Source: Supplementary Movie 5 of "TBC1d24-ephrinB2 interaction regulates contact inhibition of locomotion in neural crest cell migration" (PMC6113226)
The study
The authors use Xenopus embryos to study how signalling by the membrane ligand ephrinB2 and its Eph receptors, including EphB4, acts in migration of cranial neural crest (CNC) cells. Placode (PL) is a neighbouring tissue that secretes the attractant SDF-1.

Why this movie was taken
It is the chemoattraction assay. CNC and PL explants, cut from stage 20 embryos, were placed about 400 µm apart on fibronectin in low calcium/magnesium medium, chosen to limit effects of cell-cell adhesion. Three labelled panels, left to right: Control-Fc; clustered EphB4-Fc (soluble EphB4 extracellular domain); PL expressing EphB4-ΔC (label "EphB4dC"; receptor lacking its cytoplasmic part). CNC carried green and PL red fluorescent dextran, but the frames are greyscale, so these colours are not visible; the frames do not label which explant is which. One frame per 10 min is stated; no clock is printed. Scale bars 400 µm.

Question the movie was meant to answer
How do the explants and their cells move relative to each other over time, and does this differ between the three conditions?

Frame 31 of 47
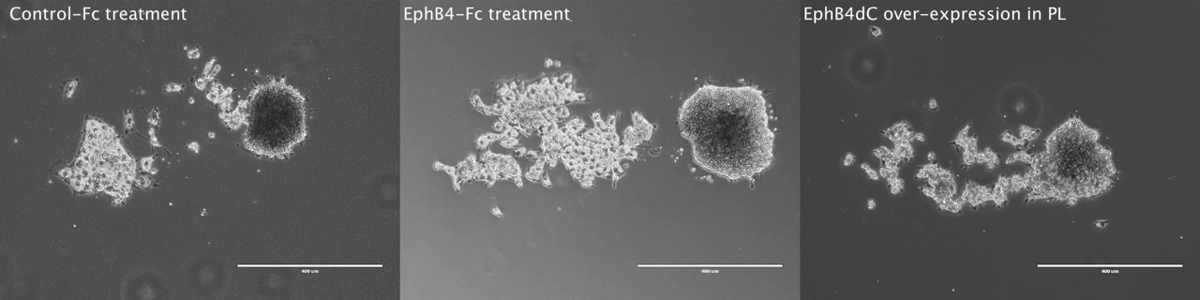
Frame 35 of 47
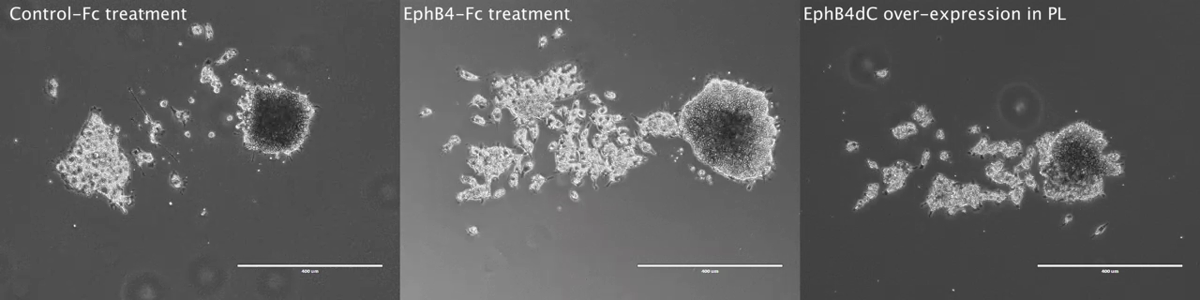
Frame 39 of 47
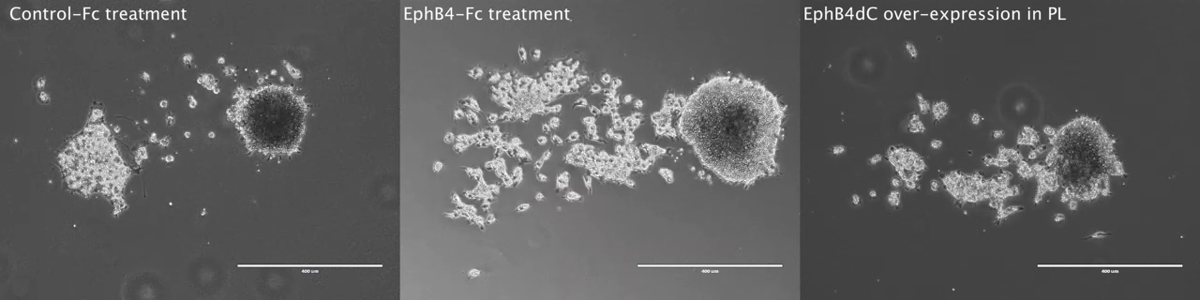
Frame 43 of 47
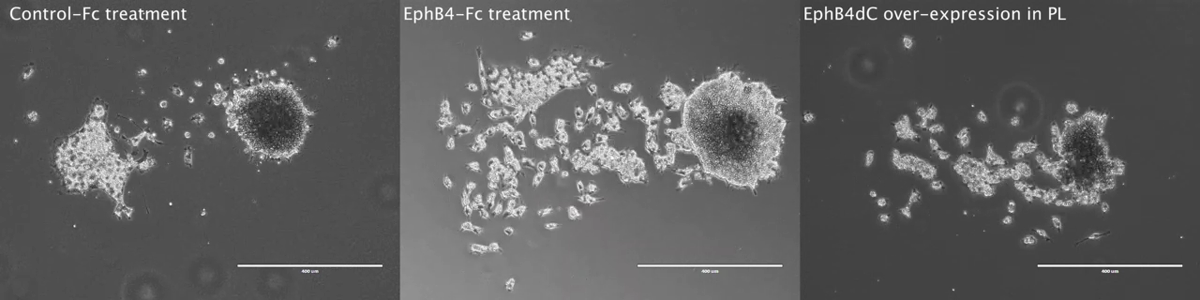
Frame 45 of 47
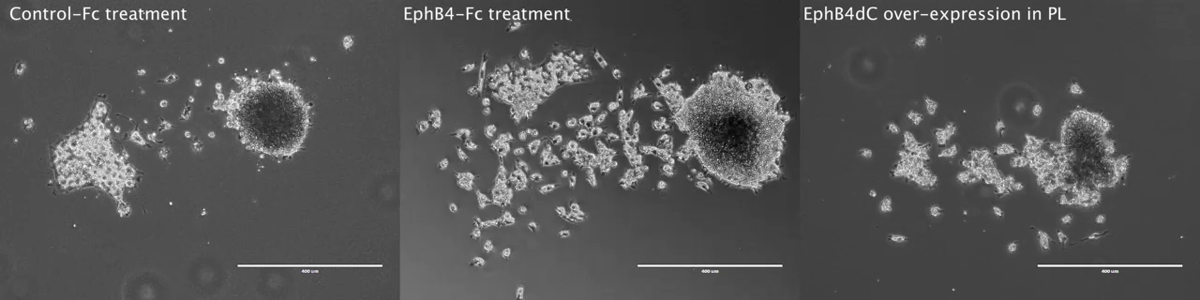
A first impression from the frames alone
Only the crest-contacted EphB4-ΔC placode reshapes, drawing in its near edge and becoming a narrow column with an irregular far edge. After sustained crest contact, the placode goes from broad and rounded to an upright mass elongated across the crest-placode axis. Its near edge withdraws, its core shifts away, and its far edge holds with small pointed projections (frames 35-46). The control and EphB4-Fc placodes stay roughly round despite contact. In earlier work, crest contact makes placode collapse locally and protrude on the opposite side. Inference: this could be a partial 'run' stalled because the far edge does not advance, or crest could be covering or displacing the thin rim. It occurs where the placode receptor overexpressed lacks its cytoplasmic part, so forward signalling by EphB4 is not an obvious cause.

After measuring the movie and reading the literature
Crest-touched placode narrows and shifts away
In one filmed frog-embryo explant pair, a placode piece carrying a tail-less EphB4 receptor drew in on the side touched by neural crest and became a narrow upright mass, but an untreated placode also shifted away after contact, so this looks like known crest-placode repulsion, and whether contact or the altered receptor caused it is untested.

When neural crest reaches a placode, earlier frog work says the placode retracts where it is touched and moves off: chase-and-run. The first reader saw such a change in the placode expressing EphB4 without its signalling tail, and thought it unique to that panel and stalled at the far edge.

The tests that would decide the cause cannot be run: there is one explant per condition, no placode without crest, and no colour in these frames. One test that could be run came out mixed. Drift away from crest rises after contact in 2 of 3 placodes (control and ΔC), but not in EphB4-Fc, which was already drifting the same way untouched. In its first ten frames after contact the ΔC placode moves no more than that untouched one.

What is seen is narrower but real. The thick part of the ΔC placode narrows along the crest-placode axis: its width-to-height spread ratio falls from 0.97 at frame 34 to 0.58 at frame 46, in 1 of 3 placodes. Its near margin moves about 36 µm. Of its four sides only the contacted one draws in; top, bottom and far edges move outward. Interior texture streams away from crest, so cells merely covering a stationary edge cannot explain it, and debris shows no stage drift.

Three parts of the description fail. The far edge advances 20-35 µm instead of holding. Far projections are present at frames 16-23, before or as the main crest mass arrives, and EphB4-Fc also has a ragged far edge. And the control placode also shifts, by 8 px at its far edge over frames 24-34. Reshaping of the ΔC piece also began before broad contact, when a thin sheet spread 10-22 px downward, so part of the elongation may be self-driven.

The paper's other data do not favour a receptor-specific effect. In two-colour Movie 4 the contacted edge recedes in 2 of 2 placodes, control and EphB4-depleted, without excluding crest signal. In Fig. 6h control and ΔC placodes are both oblique bands beside crest. The text describes crest migration toward the ΔC placode and cites placode repulsion by crest, without measuring placode shape in the passages read.

The simplest reading is known heterotypic contact inhibition, at 50%, with self-driven remodelling the main rival. Truncated or kinase-dead Eph acts as dominant negative at another frog boundary, so a response persisting without the tail would be mildly interesting, but one explant with its endogenous receptors cannot establish it. This movie's dextran channels and lone ΔC placodes would settle it.

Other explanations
1. Autonomous remodelling (25%): a piece that first spread as a thin sheet, then thickened. For: 10-22 px downward flow before contact; thick core later moves onto the sheet; untouched EphB4-Fc placode drifts the same way (far half +13 px frames 12-24; +2-3 px per 4 frames). Against: retraction confined to the contacted side; late motion exceeds the other panels.
2. Mechanical push or traction by the crest mass (15%). Same evidence as the leading account; no force or actin data separate them.
3. True EphB4-ΔC effect on placode (6%). For: 1 of 1 ΔC placodes narrows, 0 of 2 others. Against: n=1, explants differ in size and crest load, control also shifts, Fig. 6h control is also an elongated oblique band by eye.
4. Overlay or optical artefact (4%). For: crest cells adjoin and may cover the near rim; greyscale only. Against: interior flow and far-edge shift.

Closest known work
Nearest opened: PMC7012813, a chase-and-run model that describes Theveneau et al. 2013 in Xenopus: crest contact suppresses protrusions locally through N-cadherin, biases them to the opposite side, and placode runs. Same: retraction at contact, displacement away. Left as new: only that 1 placode carrying EphB4-ΔC shows it and becomes a tall narrow core. The 2013 paper itself was not found, not opened.
PMC4172438 (opened): Xenopus ectoderm-mesoderm separation; kinase-dead EphB4 is dominant negative, inhibiting separation about as much as cytoplasmic truncations; reverse signalling contributes. Different tissue and readout.
PMC6113226 (source, opened): same assay, no placode shape.
PMC5988567, PMC4552721 (abstracts in searches only): crest-crest CIL.

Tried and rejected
Texture outline merged crest with placode after contact; its near edge was not used. Fixed-window outline failed in EphB4-Fc (background gradient); a local core threshold was used. Core masks leaked into the sheet in ΔC frames 16-30 and are not cited. Stage drift and pure overlay rejected. Overlap as the cause of Movie 4 recession was tested by dropping the green exclusion: recession stays. Contact-aligned drift was tested: rises in 2 of 3 placodes, not in EphB4-Fc. Seven searches found nothing on placode shape under EphB4-ΔC.

